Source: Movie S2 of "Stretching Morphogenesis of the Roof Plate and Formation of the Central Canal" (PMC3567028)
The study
The authors use transgenic zebrafish with cytosolic GFP in the roof plate, the cells along the dorsal midline of the neural tube, to follow these cells in living embryos while the primitive lumen of the spinal cord becomes the central canal.

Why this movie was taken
It is the higher-resolution of two live recordings of normal development, with no drug or knockdown mentioned. It shows the spinal cord of the enhancer-trap line SqET33-E20. GFP (grey here, brighter means more signal) marks roof plate cells; the caption also mentions a GFP-positive neuron. The paper does not describe this line's full expression pattern. Dechorionated embryos were anaesthetised, mounted in agarose and filmed by confocal microscopy. Single panel; probably a side view with dorsal up, but the orientation is not stated. The caption gives 47–65 hours post fertilization; 41 frames, so roughly 27 min apart if evenly spaced (inferred). No clock or scale bar is visible in the supplied frames.

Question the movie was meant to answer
Do the shape and position of the roof plate cells change over this period, and how do GFP-positive neurons behave near the midline?

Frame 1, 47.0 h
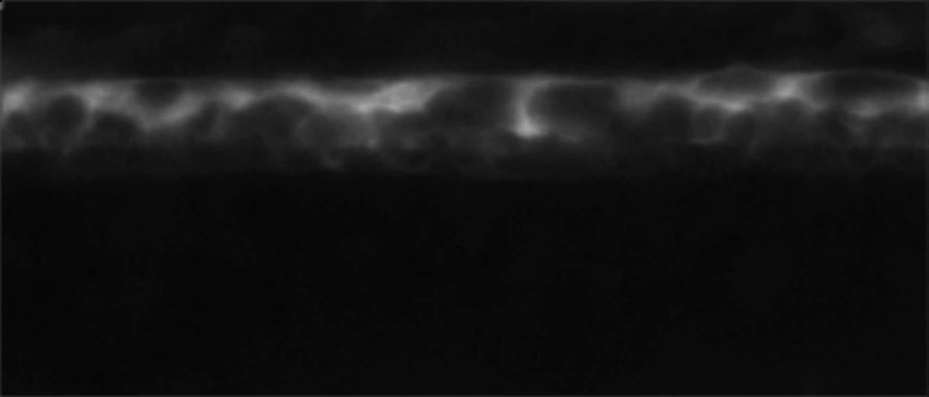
The roof plate is still a compact strip along the dorsal midline of the spinal cord at 47 h. Its cells are neuroepithelial-derived glia that close the top of the neural tube; in vertebrates generally they also secrete dorsal patterning signals such as Wnts and BMPs. Like other neuroepithelial cells, they are polarised, with apical surfaces facing the lumen and basal sides at the outer surface of the cord. At earlier stages that lumen is a tall midline slit, and it must shrink to the small, ventrally placed central canal. The movie asks whether roof plate cells keep their dorsal position and shape during this change, or remain attached to the lumen and have to deform.

Cytosolic GFP fills whole cells, so it should reveal fine extensions as well as cell bodies. Taking dorsal as up, labelled cytoplasm forms a shallow, uneven band that moulds around rounded, GFP-poor profiles, probably unlabelled neurons or progenitors, perhaps including large Rohon-Beard sensory neurons. One brighter cell sends a short, thick extension ventrally between two of these profiles; whether it is roof plate or the GFP-positive neuron cannot yet be told. Only weak signal lies just beneath the band, and no labelled process is detectable deeper, where the lumen or canal presumably lies.

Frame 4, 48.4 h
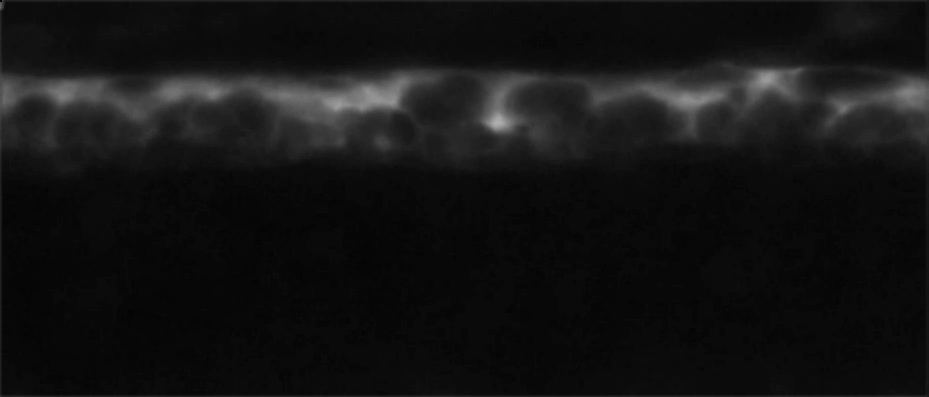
The roof plate has not begun to stretch ventrally. After about 1.4 h its cells still hold their dorsal position as a continuous shallow band, and no GFP-filled process reaches the deeper cord. If these cells must later deform to stay in contact with a shrinking lumen, that phase has yet to start, or its processes are too thin or too dim to detect here.

The bright cell keeps its short ventral extension, which ends in a brighter, slightly widened foot. It has not clearly lengthened; it moves with its neighbours, so this is drift rather than migration. Such stability argues against an actively advancing growth cone, but a settled neuron or a roof plate cell wedged between neighbours both remain possible.

The GFP-poor cell beside it now has a rounder, sharper outline, and the adjoining labelled cytoplasm ends in a concave edge against it. The soft roof plate cells may be moulding around stiffer neighbours, though a small focus shift could expose the same contours.

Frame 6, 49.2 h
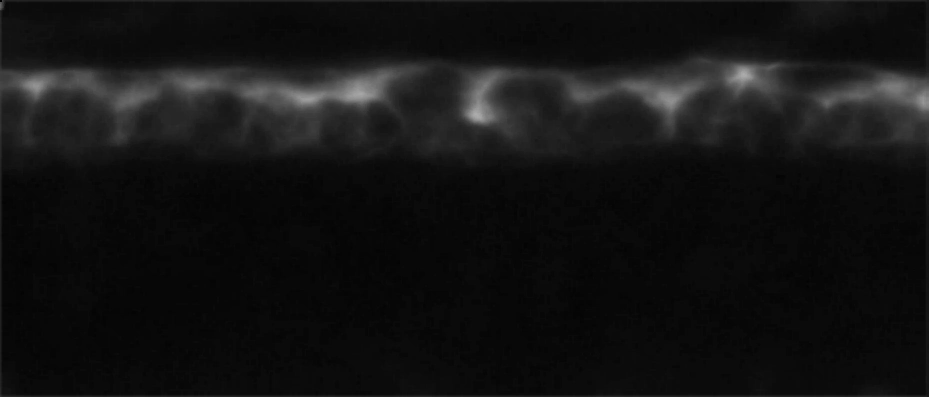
The roof plate is still not stretching toward the deeper cord, but its cells now show more labelled cytoplasm wedged between their rounded neighbours. Two narrow GFP-filled wedges, one on each side of the bright cell and well away from it, have become clearer and reach close to the lower edge of the labelled layer. They could be early ventral extensions of roof plate cells squeezing through the gaps, or thin sheets already there that a small focus shift has brought into view. The layer's lower and dorsal edges shift dorsally together and its depth hardly changes, so I favour packing or focus over real elongation.

The bright cell has kept its foot at about the same depth, while its stalk now curves along the neighbouring GFP-poor cell. It shifts along the cord together with the cells around it, so it is bending passively or being reshaped by contact rather than migrating. Its identity remains open: it has not grown an axon-like process, nor made visible contact with the lumen.

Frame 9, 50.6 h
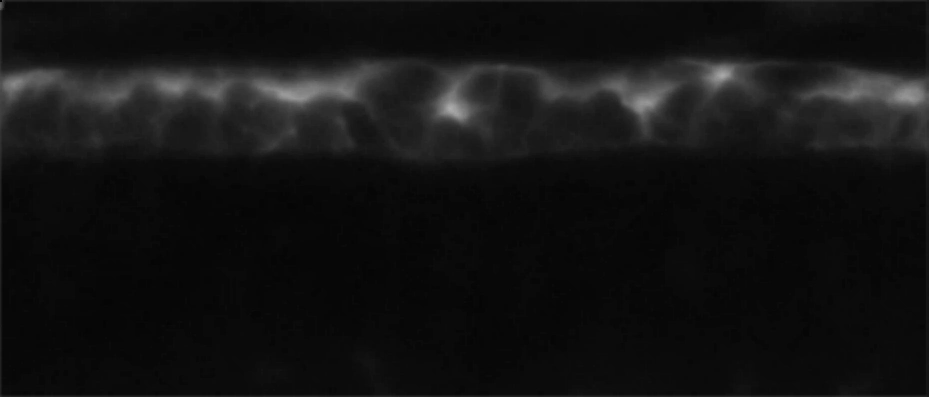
The roof plate cells are repacking within the dorsal layer, still without stretching toward the deeper cord. The bright cell's foot keeps its depth below the dorsal edge but has turned from a hook into a compact, several-sided wedge, its concave lower face capping a rounded profile now distinct beneath it. A growth cone would be expected to advance or extend fine protrusions, so this looks more like soft cytoplasm squeezed where several cells meet. It does not settle the cell's identity.

Nearby, a dark, rounded profile has progressively become a narrow oblique one, while faint labelled borders now trace neighbouring contours down to the layer's lower edge. Thin roof plate sheets may wrap these cells, or the cells themselves may carry weak GFP; a focus shift could also contribute. Of the two wedges noted earlier, only the one beyond the bright cell's curved stalk remains distinct; the other has faded, which weakens the case for coordinated ventral extension.

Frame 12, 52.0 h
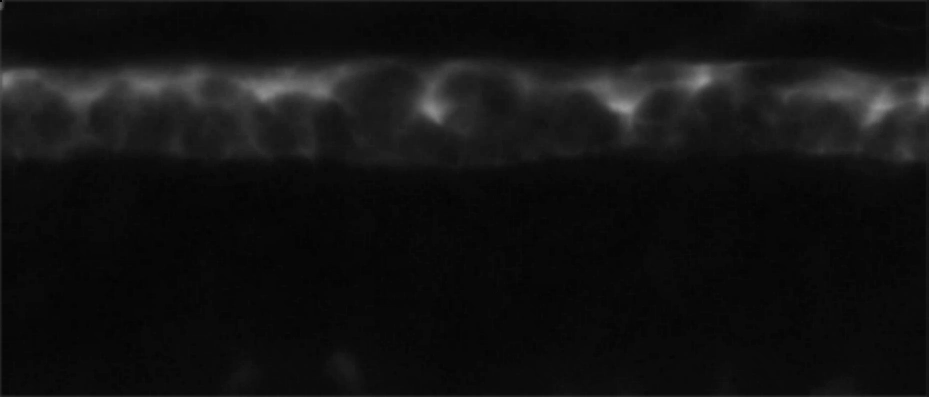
The roof plate cells are still changing shape within the dorsal layer, with little ventral stretch so far. The bright cell's foot has gone from a compact wedge at 51.0 h to a narrower, slanted tip, while its stalk curves more closely around one large GFP-poor neighbour. The rounded profile beneath has lost its sharp outline. Soft cytoplasm filling a changing gap would explain this, though a shift of the focal plane could contribute; the tip has not advanced as a growth cone should.

The wedge beyond the stalk sharpens its thin ventral tail at 51.0 h. By 52.0 h the tail is blunter and somewhat dimmer but still runs towards the lower edge of the layer. A tail that persists while its outline changes fits a narrow roof plate process already held between neighbours better than a brief squeeze, although focus clearly affects how well it shows. Another wedge, farther along the cord, now slants more ventrally and needs following.

Far below, faint separate profiles have become clearer. No visible process links them to the roof plate, so they are probably other weakly labelled or autofluorescent cells.

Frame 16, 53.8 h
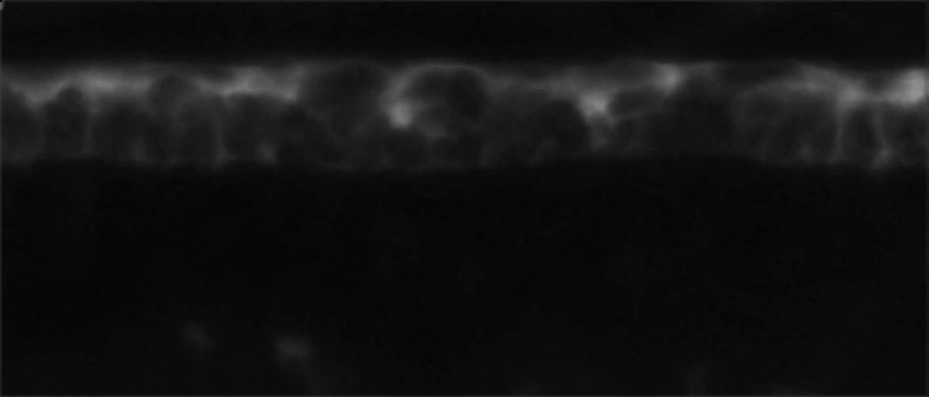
Roof plate cells now show the first convincing ventral processes, and the labelled layer has begun to deepen. The slanted wedge flagged earlier, well along the cord from the bright cell, has become a thin, upright strand by 52.9 h. It and a neighbouring strand persist through 53.8 h and span the layer, the neighbour ending in a brighter foot at its lower edge. Fainter strands and basal foci appear on the other side of the bright cell too. The lower edge sinks slightly while the dorsal edge holds, so the layer is now about 6 to 9% deeper than at 52.0 h. Cells narrowing and lengthening while still anchored at a ventral, perhaps apical, surface would look like this, although thin walls already present may also be coming into focus.

The bright cell does not join in clearly: its slanted tip rounds into a compact knob at about the same depth, with no axon-like outgrowth.

The faint deep profiles move dorsally and farther along the cord than the layer does, so they are not simply drifting with it. Migration or tissue tilt could explain this.

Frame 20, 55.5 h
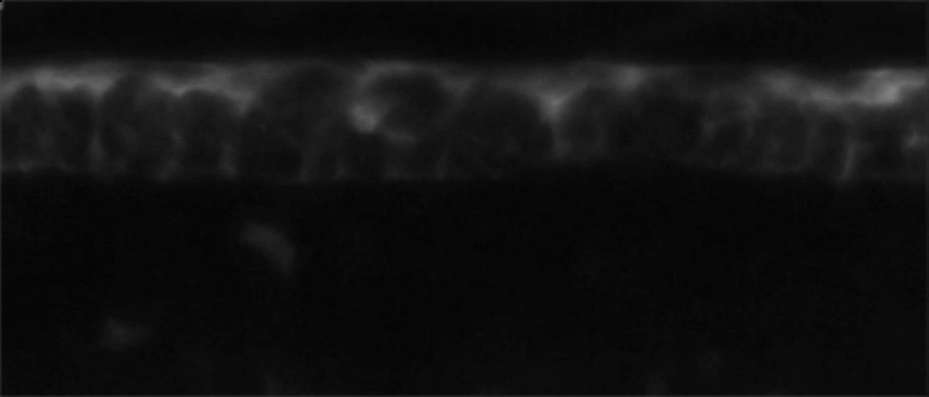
Roof plate cells keep stretching ventrally: the lower edge of the labelled layer sinks steadily while its dorsal edge holds, deepening the layer by a further tenth or slightly more. Thin strands now reach that edge at several sites, including beneath the bright cell. The wedge beyond its stalk keeps a slender tail, which lengthens as the lower edge moves away. Dorsally held cells whose ventral, presumably apical, ends are drawn down by a receding lumen would look like this; slow tissue tilt or a focus shift could also contribute.

The bright cell's knob stays at nearly the same depth, but the fine curved sheet or process from it is now clear, cupping the large GFP-poor neighbour's underside. That looks more like wrapping than axon outgrowth.

Far below, one profile vanishes between 53.8 and 54.2 h as another appears well dorsal to it, with a faint tail pointing back towards the old position. This is probably one cell that shifted its body quickly and then nearly paused before elongating obliquely. Such a motile cell could be a neuron, a glial precursor or a macrophage, but hardly roof plate.

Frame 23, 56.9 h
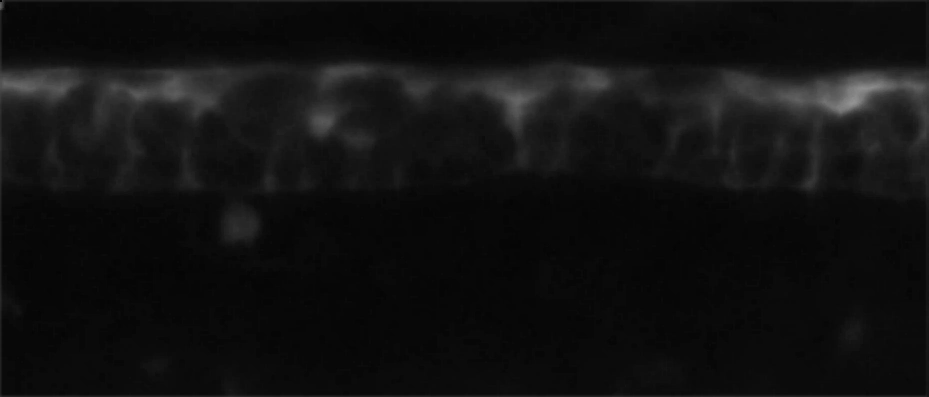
The roof plate cells continue their ventral stretch. The layer's lower edge sinks further while its dorsal edge shifts much less, and the strand farthest along the cord now runs nearly the full depth of the layer. Another, beside the bright cell, sharpens into a continuous stalk with a brighter foot at the lower edge. Processes anchored there, perhaps apically, and lengthening as the lumen recedes would fit, though tilt or refocusing could still contribute.

The bright cell's knob holds its depth, but the fine sheet under its neighbour shrinks to a short, blunt patch, so any wrapping is not progressing.

The fastest changes are in the deep cells. The one nearest the layer shortens, then by 56.5 h moves up toward it trailing a tapered ventral tail, and by 56.9 h it is round, just below the lower edge. A second deep cell draws out into a curved spindle at 56.0 h and slides along the cord almost out of view by 56.9 h. Extension followed by displacement in two cells suggests active migration. Rounding could be a pause, preparation for division, or an end-on view; no contact with a roof plate cell is visible. Either could be a GFP-positive neuron, as well as the glial or macrophage options raised earlier.

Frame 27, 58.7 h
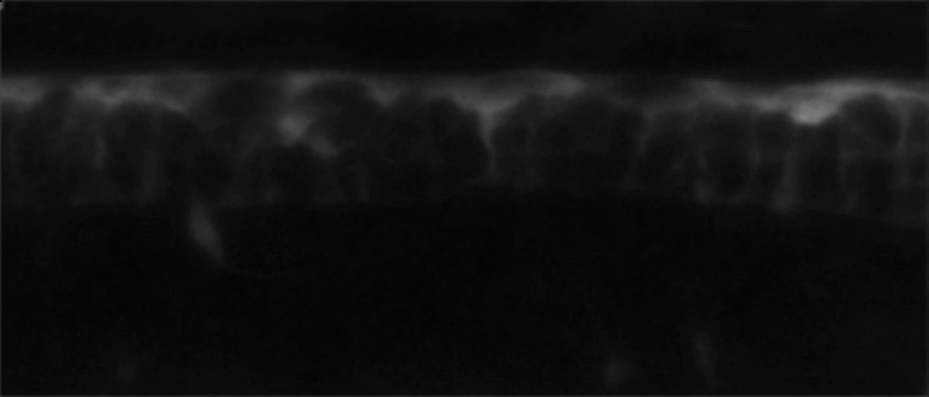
The deep cell makes an excursion into the outline of the labelled layer and back out. It stretches dorsally until it meets the lower edge, then its body sits inside by 58.2 h, trailing a thin ventral process. That process bends to run along the cord well below the layer, and the bend stays in place from 57.8 h while the body moves. By 58.7 h the body is a slanted spindle below the edge again, with no sign of division. The body probably slides up and back along a fixed process, as migrating neurons are known to do. This favours a GFP-positive neuron over a macrophage without proving it. Overlap in depth could mimic entry, so contact with roof plate cells is unproven.

Meanwhile the roof plate cells keep stretching more slowly: the lower edge sinks a little further than the dorsal edge, deepening the layer by about another twentieth. Their brightest cytoplasm stays dorsal, and the tail of the wedge beyond the bright cell thins and lengthens. Other strands dim and blur, through thinning, bleaching or focus.

The bright cell's knob regains a short oblique arm beneath its neighbour, so that contact is reversible.

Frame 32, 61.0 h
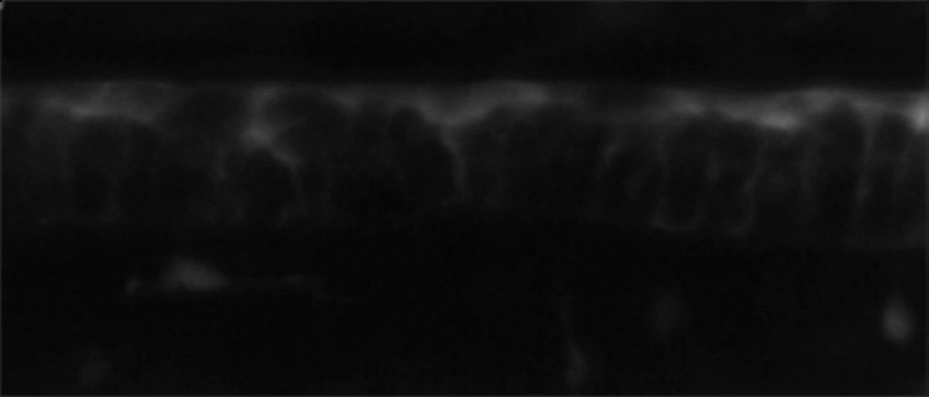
The deep cell now shows a long process along the cord and keeps probing the layer. Its body dips back into the lower part of the layer at 59.1 h, leaves by 59.6 h, and its tip crosses the edge again at 60.0 h. By 60.5 h the body has sunk onto the longitudinal process, and by 61.0 h it is flattened there with thin arms both ways. The process was there before the descent, so the body probably slid down onto it. This resembles a neuron reorienting longitudinally, but other identities remain open. The line also labels migratory microglia (PMC5770639), and some spinal microglia in zebrafish patrol up and down the cord (PMC4553390). Another elongated cell lies along the cord at 59.6 to 60.0 h and is gone by 60.5 h, and a third shows a fine dorsal process, so several labelled cells are active here.

The roof plate cells keep elongating, the layer deepening by roughly 13 to 15%. Several strands end in feet that bend along the lower edge, suggesting anchorage there. The bright cell's arm now appears continuous with a strand running down almost to that edge, which favours roof plate identity and weakens my earlier wrapping interpretation, though overlapping processes could mimic the join.

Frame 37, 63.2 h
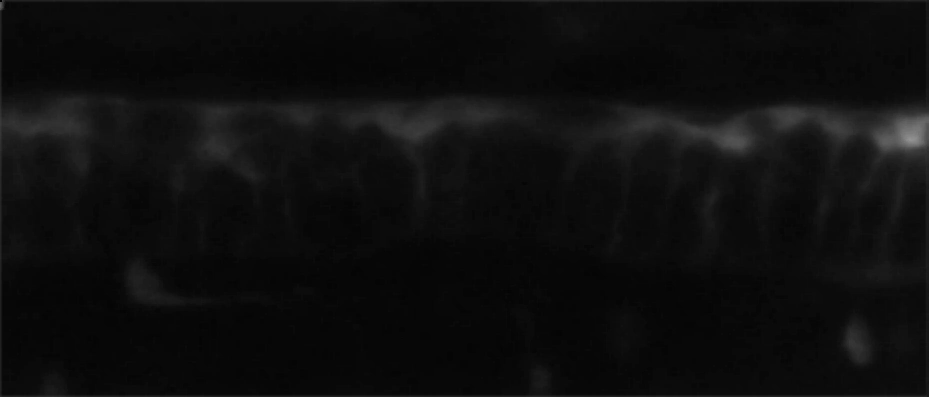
The roof plate cells are still elongating while their brightest cytoplasm stays dorsal. The whole cord drifts ventrally, but the layer's lower edge sinks more than its dorsal edge, deepening the layer by roughly another tenth. Well along the cord from the bright cell, bent feet give way to straighter, slender strands between 62.3 and 63.2 h, and a faint labelled line marks the lower edge beneath the farthest ones. Cells pulled taut between dorsal bodies and ventral, perhaps apical, anchors would look like this, though refocusing could hide the feet.

The bright cell dims, but its arm still runs into the upper part of the deeper strand at 62.8 h; by 63.2 h the lower part is too faint to follow. The join therefore lasted for about two hours, which supports a deep roof plate process, although overlapping cells remain possible. Its fading probably reflects bleaching and loss of focus rather than retraction.

The deep cell repolarises: its shorter arm disappears, its body bends dorsally by 61.9 h, and its tip rises close to the layer's lower edge at 62.3 h, then partly draws back. Its long process along the cord persists throughout. A lasting process with a mobile body fits a neuron, though a patrolling microglial cell is not excluded, and contact with roof plate cells remains unproven.

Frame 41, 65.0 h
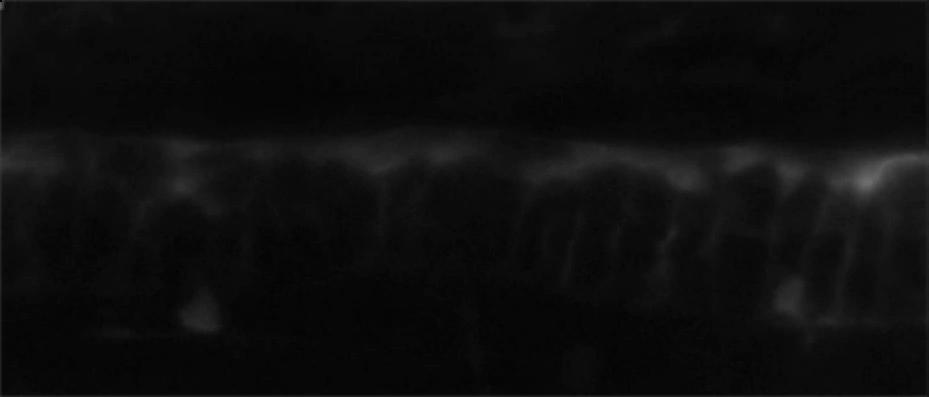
The first deep cell now moves its body along its own process, the clearest migratory step so far. It flattens onto the long process by 63.7 h. Between 64.1 and 64.5 h its body jumps to the other end, against the drift of the cord, leaving a thin trailing process and pointing a blunt tip dorsally, which lies at the layer's lower edge by 65.0 h. This looks like somal translocation of a neuron. A microglial cell can also move this fast (about 1.5 µm/min in zebrafish spinal cord, PMC4553390), so speed alone does not identify it.

A second deep cell repeats the earlier excursion: it lengthens dorsally, meets the labelled lower edge at 64.1 h, and sits inside the layer's outline by 64.5 h, trailing a tail across that edge. It remains there at 65.0 h. Two cells doing this shows that the behaviour is not a single accident, but both could be passing beside the roof plate at another depth.

The roof plate cells now deepen hardly at all beyond the cord's ventral drift, so the stretch is levelling off here. Slender strands still link dorsal cytoplasm to the lower edge, consistent with stretching between fixed dorsal bodies and probable apical anchors; the lumen itself is unlabelled.

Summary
Roof plate cells close the top of the neural tube. When the tall primitive lumen shrinks to a small ventral canal, they must either detach from it or lengthen to keep contact. Between 47 and about 52 h they form a shallow dorsal layer that moulds around rounded, GFP-poor neighbours, with almost no change in depth. From about 52 to 53 h thin GFP-filled strands span the layer and its lower edge begins to sink faster than its dorsal edge. This continues until about 63 to 64 h, then levels off, leaving the layer about 1.6 to 2 times as deep as at 50.6 h, depending on position. The brightest cytoplasm stays dorsal throughout, joined by slender strands to the lower edge. This suggests dorsal cell bodies drawn out towards ventral, probably apical, anchors as the lumen recedes, though neither lumen nor anchors are labelled. Other work finds that roof plate cells lengthen while keeping contact with the shrinking lumen (PMC8395932).

Faint deep cells are visible from about 51 h, and one jumps dorsally at 54.2 h. It enters or touches the layer's outline at 57.8 to 58.2, 59.1 and 60.0 h, settles along a longitudinal process by 61 h and moves its body along it between 64.1 and 64.5 h. A second enters the layer's outline at 64.5 h.

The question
The movie answers partly. Roof plate shape clearly changes: the shallow band at 47.0 and 50.6 h becomes a deeper layer with spanning strands at 55.5 and 58.7 h, then long, thin processes at 65.0 h. The brightest cytoplasm, probably the cell bodies, keeps its dorsal position within the cord, so this is stretching rather than wholesale ventral migration. The study's lower-resolution recording of the same process supports this: the line along the lower ends of the processes becomes visible at about 52 h and sinks until about 65 h, while a deeper labelled line stays at nearly the same depth. Tilt or refocusing alone is therefore unlikely, though lumen contact cannot be tested.

Neuronal behaviour is less certain. Deep cells move actively, approach the layer and appear to overlap it (58.2, 59.1, 64.5–65.0 h). Their long processes and sliding bodies suggest neurons, but this line also labels migratory microglia (PMC5770639). Without a neuronal marker or depth information, identity, true entry and midline crossing remain unproven.

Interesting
1. The deep cells extend, withdraw and shift their bodies along thin processes. They may be neurons probing roof plate cells for a route or a barrier, or patrolling microglia. Motility is fairly certain; identity and contact are not. A neuronal and a microglial marker, a roof plate membrane reporter and z-stacks would show which; roof plate ablation would test dependence.

2. Stretching looks uneven along the cord: the layer deepens about 1.6-fold under the bright cell and the nearby wedge, but about two-fold well away from them. Lumen retraction might progress along the axis, large neighbours might resist it, or the tissue may be tilted. Confidence is moderate. Filming several axial levels with the lumen labelled, and cutting strands by laser to measure recoil, would test timing and tension.

3. The bright cell's knob stays in the dorsal part of the layer beside a large GFP-poor neighbour, while strands elsewhere lengthen. From about 60.5 to 62.8 h its arm appears joined to a strand running towards the lower edge. It may be a roof plate cell with a deep process, or a neuron overlapping one. The persistence is clear, identity unknown. Single-cell photoconversion with a Rohon-Beard marker would distinguish these.

